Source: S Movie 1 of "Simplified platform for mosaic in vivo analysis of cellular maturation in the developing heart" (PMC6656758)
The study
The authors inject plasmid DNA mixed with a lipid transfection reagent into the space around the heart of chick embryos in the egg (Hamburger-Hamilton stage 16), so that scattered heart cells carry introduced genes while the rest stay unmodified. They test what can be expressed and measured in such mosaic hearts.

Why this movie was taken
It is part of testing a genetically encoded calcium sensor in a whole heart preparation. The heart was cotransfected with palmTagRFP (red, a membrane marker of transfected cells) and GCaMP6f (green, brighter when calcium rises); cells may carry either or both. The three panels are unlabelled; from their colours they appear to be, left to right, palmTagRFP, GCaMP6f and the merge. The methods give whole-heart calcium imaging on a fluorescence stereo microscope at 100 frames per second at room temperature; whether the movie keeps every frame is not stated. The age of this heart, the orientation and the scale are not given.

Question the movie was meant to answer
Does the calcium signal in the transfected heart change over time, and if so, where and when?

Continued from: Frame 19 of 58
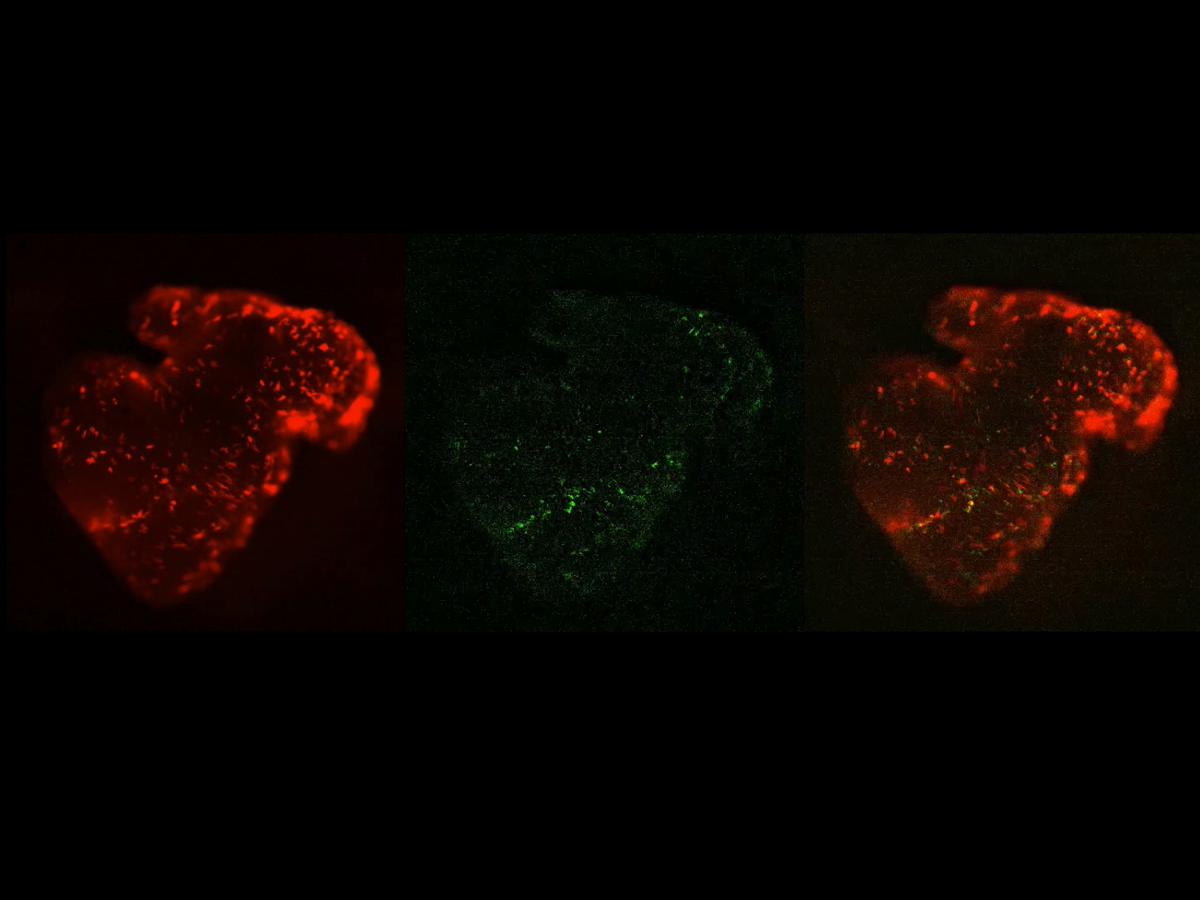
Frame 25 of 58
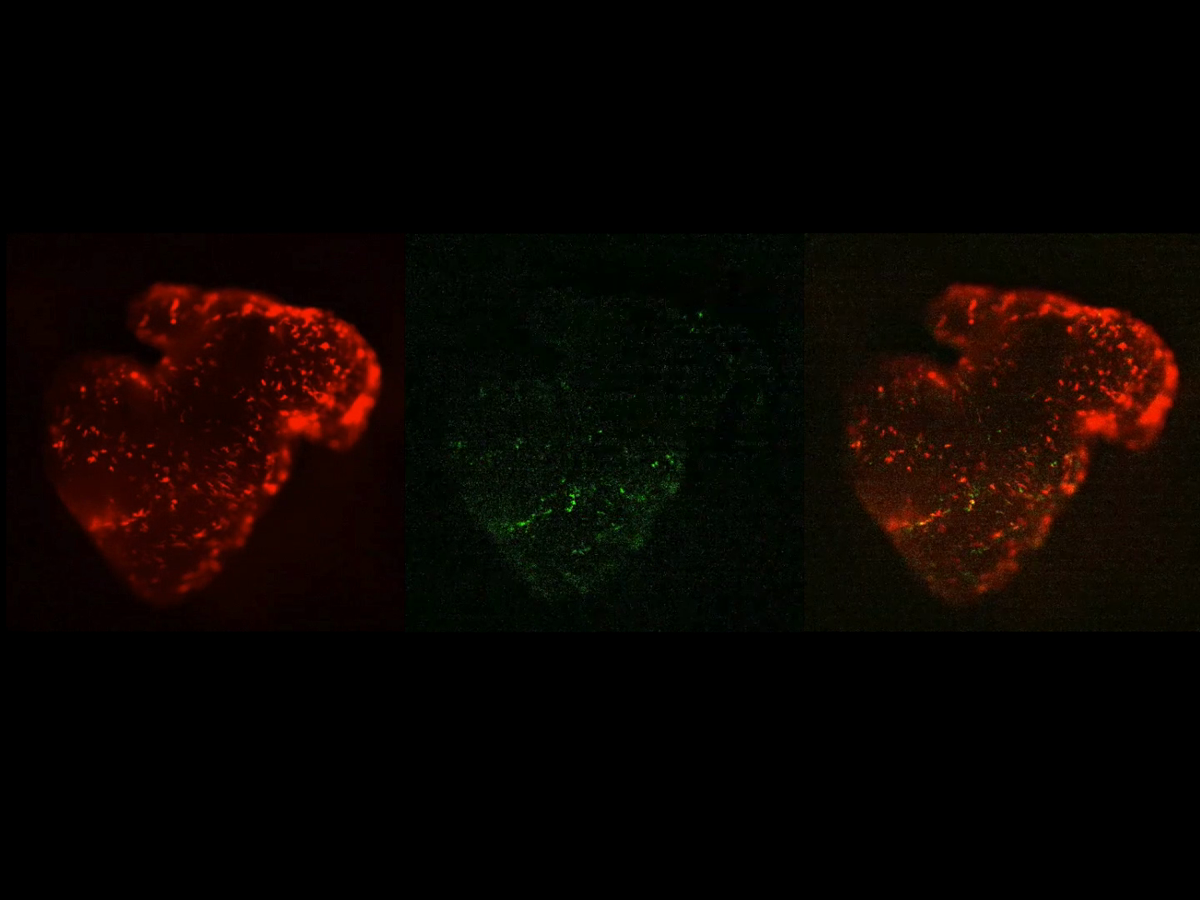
The lobe's muscle has almost finished clearing calcium, while the ventricle-like chamber holds its transient near a plateau. GCaMP6f along the lobe's border fades progressively and is close to noise by frames 24 to 25, with only a few dim cells left near the top. The far arm is still a faint outline at roughly a quarter to a third of its peak, in keeping with its later start. The lobe's fall takes longer than its rise, as expected if calcium channels open quickly but pumping and exchange remove calcium gradually. If every frame was kept, though, the lobe signal halves about every 40 to 45 ms, faster than purified GCaMP6f releases calcium at 20 °C, about 290 ms (PMC5138832). Frames may therefore have been dropped, or removal of the resting signal may have cut off the tail.

In the chamber, the same central and lobe-side flank cells stay bright with little net change, so influx and removal are probably nearly balanced, helped by slow sensor unbinding. A sustained ventricular action potential could maintain that influx, but voltage is not measured here. The chamber is also at its most contracted, its marked outline about 2% smaller in area than at rest and the upper wall nearly 5%. Chick ventricles studied earlier in development likewise hold their contraction briefly before relaxing slowly (PMC6889516). The arm is re-expanding as its calcium falls.

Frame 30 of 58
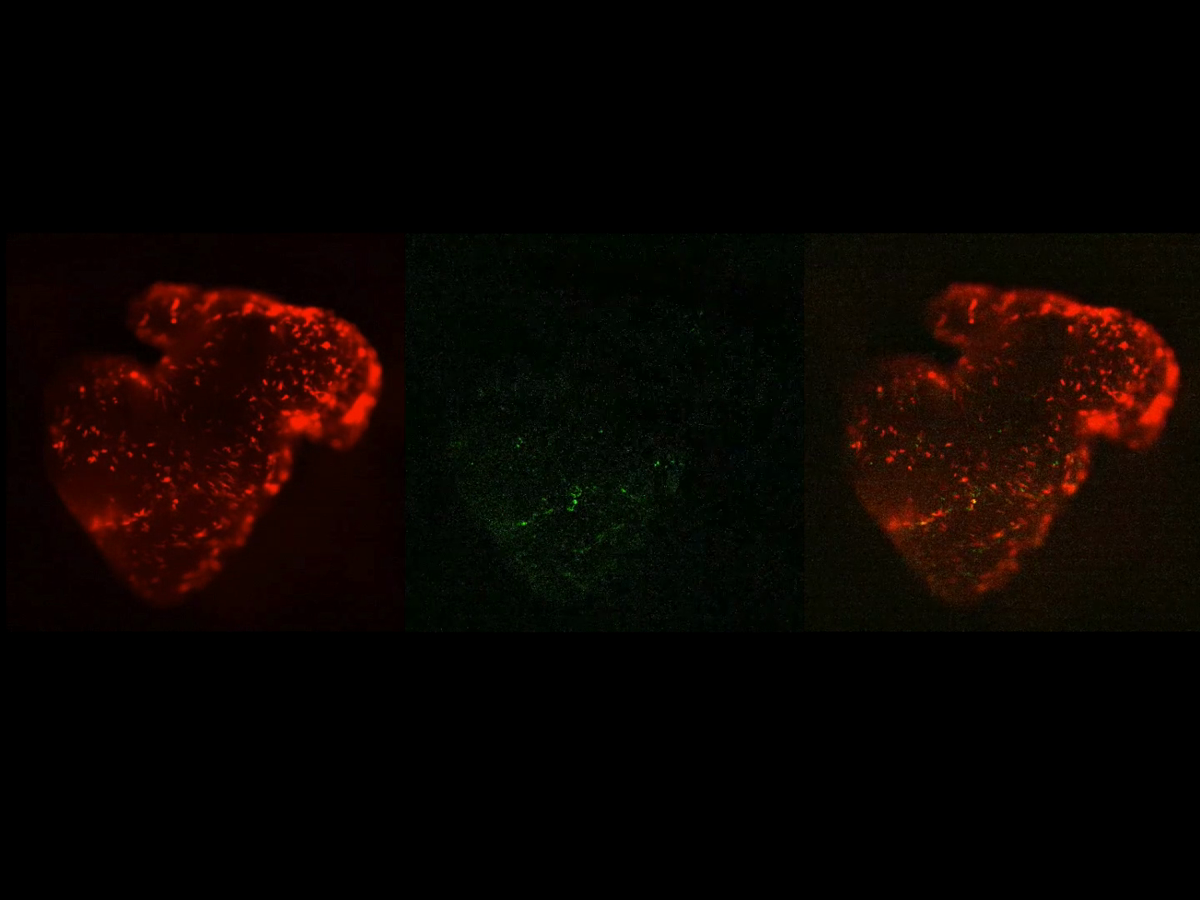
The ventricle-like chamber has left its plateau and entered recovery, so its muscle is now removing calcium faster than calcium arrives. GCaMP6f holds through about frame 26, then falls unevenly: by frame 30 the flank below the lobe is down to about 40% of its peak, the central wall to about 60%, and the far flank and tip still keep about 70%, seen as haze along the chamber's outline. The likely cause is repolarization closing L-type channels, leaving SERCA and the sodium-calcium exchanger to lower calcium, with sensor unbinding slowing the apparent fall.

Each region is compared with its own peak, so the difference is not simply sensor amount. The lobe-side flank rose early and clears first; the tip and far flank rose later and clear later. Calcium thus broadly leaves in the order it arrived, although the weakly lit upper wall, late to rise, is also falling early. Bleaching is an unlikely cause, because lobe and chamber faded at different times under shared illumination.

The lobe's last bright cells have almost reached noise, completing its transient. The chamber's palmTagRFP-marked cells have begun to drift back toward their resting positions, so relaxation accompanies the fall in calcium.

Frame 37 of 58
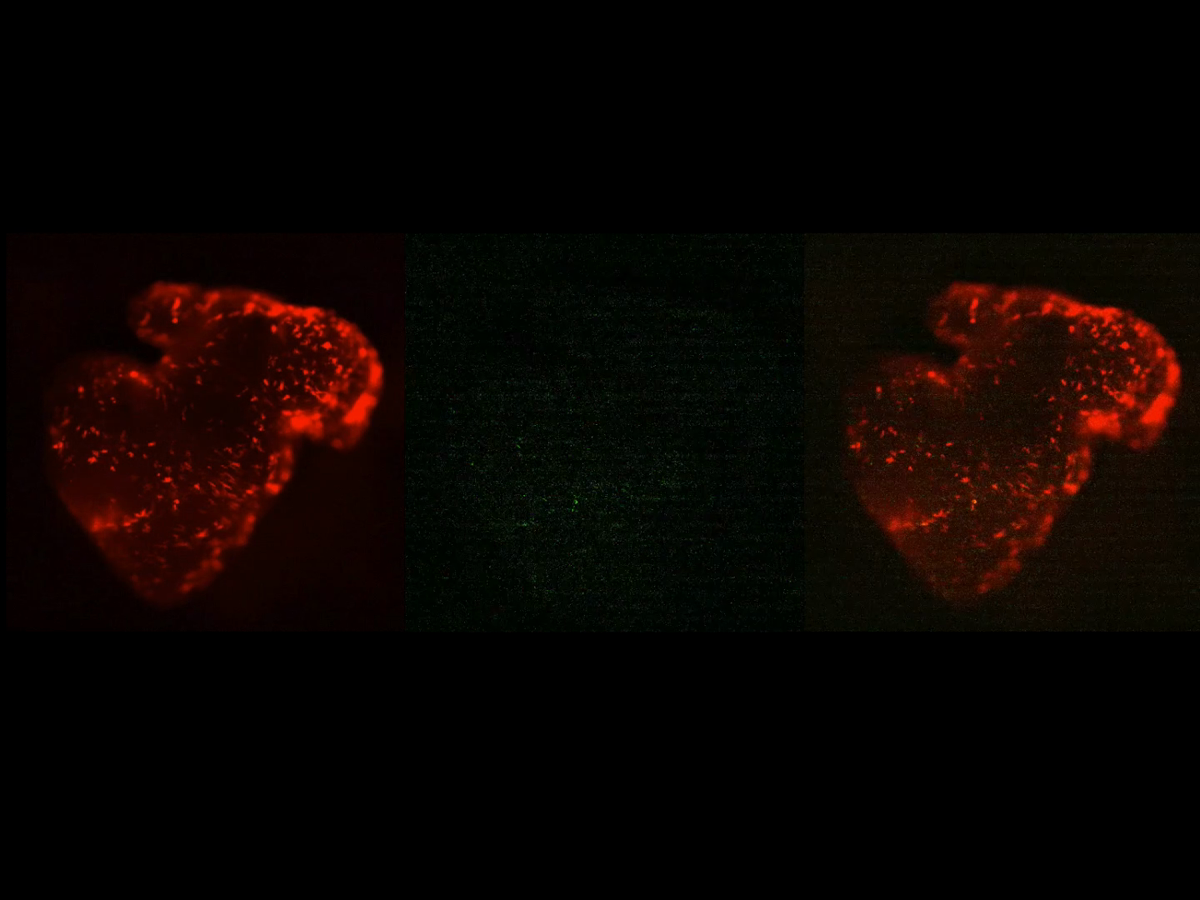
The ventricle-like chamber is well into calcium removal, bringing the heart close to rest between beats. GCaMP6f still forms a haze over the far flank and tip at frame 33, at about half its peak, while the lobe-side flank is down to about a quarter. By frames 36 to 37 the wall as a whole holds roughly a fifth to a third of its peak, with a few weak central cells standing out. This decline is more gradual than the chamber's upstroke, as expected when SERCA and the sodium-calcium exchanger lower calcium after channels close, with sensor unbinding stretching the tail.

palmTagRFP stays bright, and its cells move smoothly back until the chamber has regained about three-quarters of its lost area; the fade persists when cells are followed through this motion, so movement or lost focus does not explain it. Because the same chamber went from dark to bright and back, the initial darkness is best explained by low resting calcium rather than absent sensor.

The lobe has not fired again, although its signal had almost cleared by frame 30. Its muscle may be excitable again but waiting for the next pacemaker impulse; a second, lobe-first rise would show that this is a repeating rhythm.

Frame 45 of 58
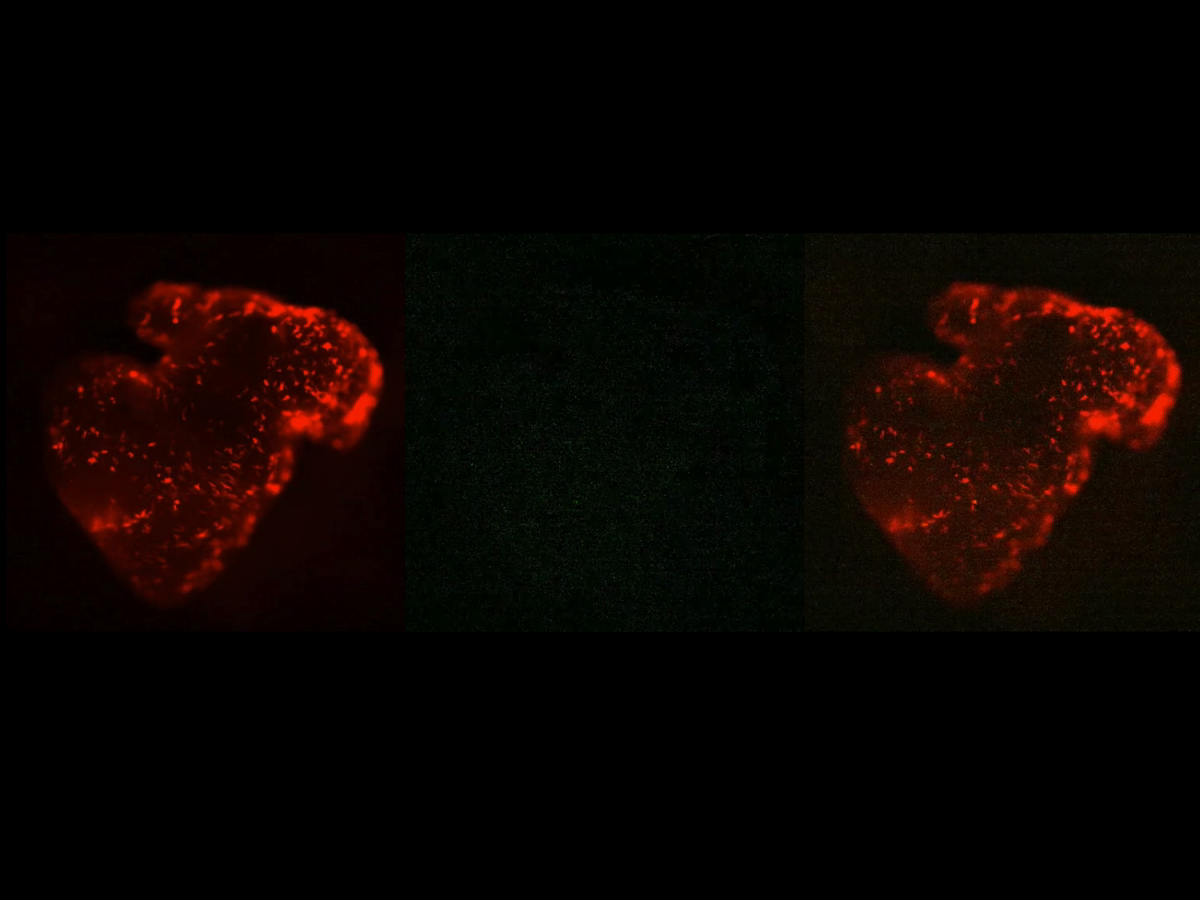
The whole heart is close to rest, with both chambers at low calcium and no new impulse started. The last central cells of the ventricle-like chamber, already weak at frame 37, lose GCaMP6f signal steadily through frames 40 to 42, and by frame 45 single cells are barely separable from noise, although the central wall on average still shows about 15% of its peak. This is the slow end of removal: as calcium nears its resting level, SERCA and the sodium-calcium exchanger have less to move, and the remaining sensor gradually lets go of its calcium. Dark cells still hold some calcium, but too little to light GCaMP6f above the noise.

The lobe stays silent, so no second beat has begun some 43 frames after the first, an interval of at least about 0.43 s if every frame was kept. Pacemaker cells, outside what this sensor resolves, are probably still depolarizing toward threshold, slowed by room temperature. palmTagRFP-marked cells remain bright and have settled back to their resting positions, so the chamber's muscle has relaxed.

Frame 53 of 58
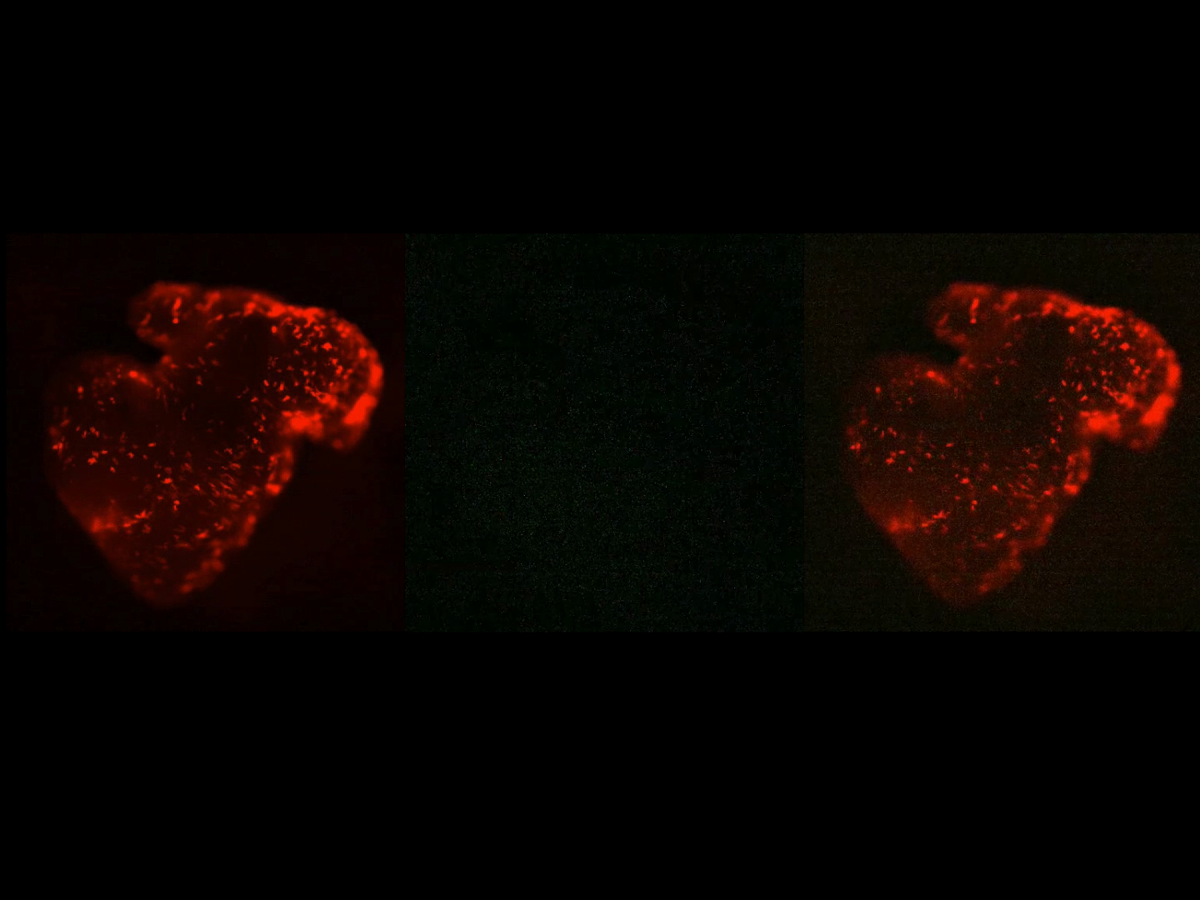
The heart stays at rest, with neither chamber starting another calcium transient. GCaMP6f shows no rise above noise in the lobe, arm or ventricle-like chamber through frame 53. No single chamber cell stands out any longer, but the central wall on average is still slightly brighter than before the beat, by roughly a tenth of its peak. Removal may therefore have a slow tail there, or compression of the movie may be holding over a faint trace. palmTagRFP-marked cells hold their positions, consistent with relaxed muscle.

No individual transfected cell lights up on its own during this pause. That fits cells electrically coupled to their neighbours and waiting for a shared impulse, rather than firing independently because of transfection, although small or local calcium releases would be missed here.

The pause since the lobe's first rise is now about 51 frames, at least about 0.51 s if every frame was kept. A slow pacemaker at room temperature remains the likely reason, but with only one beat recorded, an irregular or failing rhythm cannot be excluded.

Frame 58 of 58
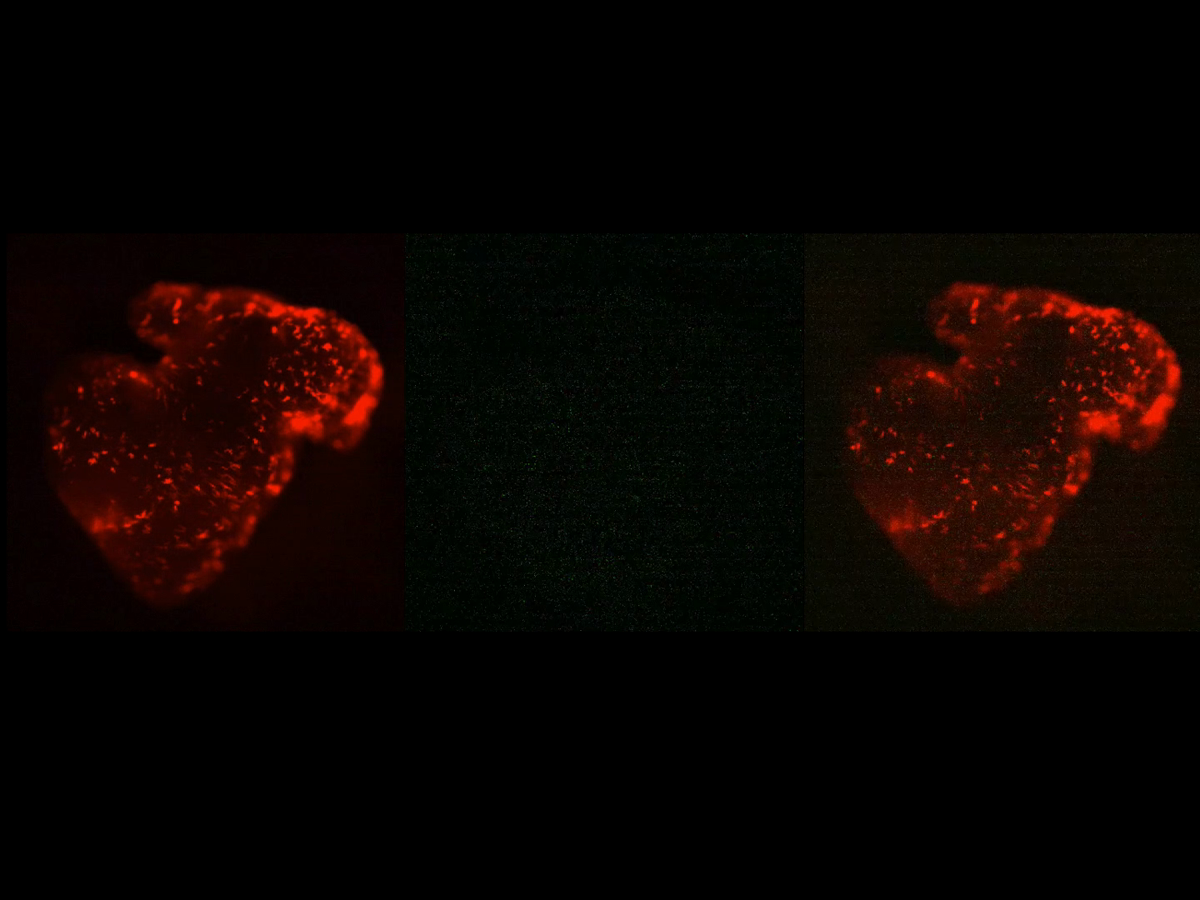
The heart ends the movie still at rest: no lobe, arm or ventricle-like chamber cell raises GCaMP6f above noise through frame 58, and palmTagRFP-marked cells hold their positions. The last frames are near copies of one another, so the pause actually observed is about 54 frames after the lobe's first rise, at least 0.54 s if every frame was kept. The clip may simply have been cut to one cycle, so it gives only a lower limit on the beat interval.

Calcium in the transfected heart therefore does change, in one ordered cycle: lobe first, then its arm about four to five frames later, then the broad chamber about nine to ten frames after the lobe, with each region falling more slowly than it rose. Each region also contracted weakly in the same order, so the sensor was following a beat that reached the muscle. That order best fits atrial tissue exciting a ventricle through a slow atrioventricular connection. It also suggests that transfected cells remain coupled to their unmodified neighbours, although the unmodified cells' calcium was not seen. Chamber identity, pacemaker site and a repeating rhythm remain inferred.

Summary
The embryonic heart muscle is an electrically coupled sheet. An action potential opens calcium channels, the calcium rise triggers contraction, and pumps and exchangers then clear it. Scattered transfected cells sample this cycle through GCaMP6f, and palmTagRFP marks where they lie and how the muscle moves.

The movie catches one cycle (times assume every 100 Hz frame was kept). All muscle starts at low calcium. The lobe, probably atrium, begins rising at frames 2–4 and peaks around frames 9–11 (about 0.1 s). Its far arm becomes clear at frames 9–10. The broad chamber, probably ventricle, starts at frames 12–13, while the lobe begins to recover. By frame 19 the chamber dominates, and it holds near a plateau until about frame 26. The lobe is almost clear by frames 25–30, and the chamber falls to about a tenth of its peak by frame 45. Both stay at rest through frame 58. The delay between chambers fits slow atrioventricular conduction. The palmTagRFP-marked cells show weak contraction in the same order: the lobe's marked area shrinks by about 6% near frame 7, the arm by 4–5% near frames 13–17, and the chamber by about 2% near frame 25, each then recovering.

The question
Yes: calcium in the transfected heart rises and falls, in a set order of place and time. GCaMP6f is at noise in frame 1, bright in the lobe and faint in the arm at frame 10, mainly in the broad chamber at frame 19, down to roughly a fifth to a third of the chamber's peak at frame 37, and close to noise at frame 58. palmTagRFP persists throughout, and the changes remain when cells are followed as they move, so lost focus, lost tissue or motion does not explain them.

The movie answers clearly whether, where and when calcium changes at chamber scale. It answers partly for finer order, because sensor is sparse and only one surface is seen. It does not show that the beat repeats, and chamber identities and absolute times remain inferred. Real time may be longer than assumed: the lobe signal halves in about 40–45 ms on this scale, while purified GCaMP6f needs about 290 ms at 20 °C to release calcium (PMC5138832). Dropped frames, or removal of the resting signal, could explain this.

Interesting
First, the chamber's calcium stays high longer than the lobe's: about 15 to 18 frames at half height in most of the chamber, against about 12. This could mean a longer ventricular action potential or slower removal. I am confident of the difference, less of its cause. Simultaneous voltage and calcium imaging, with SERCA or exchanger blocked, would test it.

Second, the chamber's central wall and lobe-side flank reach half their rise together, and the tip and upper wall about three frames later; the lobe-side flank also clears before the tip. This order survives scaling each region to its own peak, so it may reflect a real activation route, but one view of sparse cells cannot name it. Uniform calcium or voltage dye, with pacing, would map it.

Third, the lobe is back to its resting size by about frame 17–18 while its GCaMP6f is still at about a third of peak. Sensor lag is the likeliest reason, though pull from the contracting chamber could also mask relaxation. A faster indicator, with and without a contraction blocker, would separate these.

Fourth, some palmTagRFP-positive cells show no GCaMP6f response of their own: about half in the chamber's upper wall, against about a quarter in the flank below the lobe. They may lack sensor or be non-muscle cells, such as epicardium. The difference is modest, because the upper wall does respond weakly. Raising calcium with ionophore, then staining for GCaMP, troponin and epicardial markers, would test this.

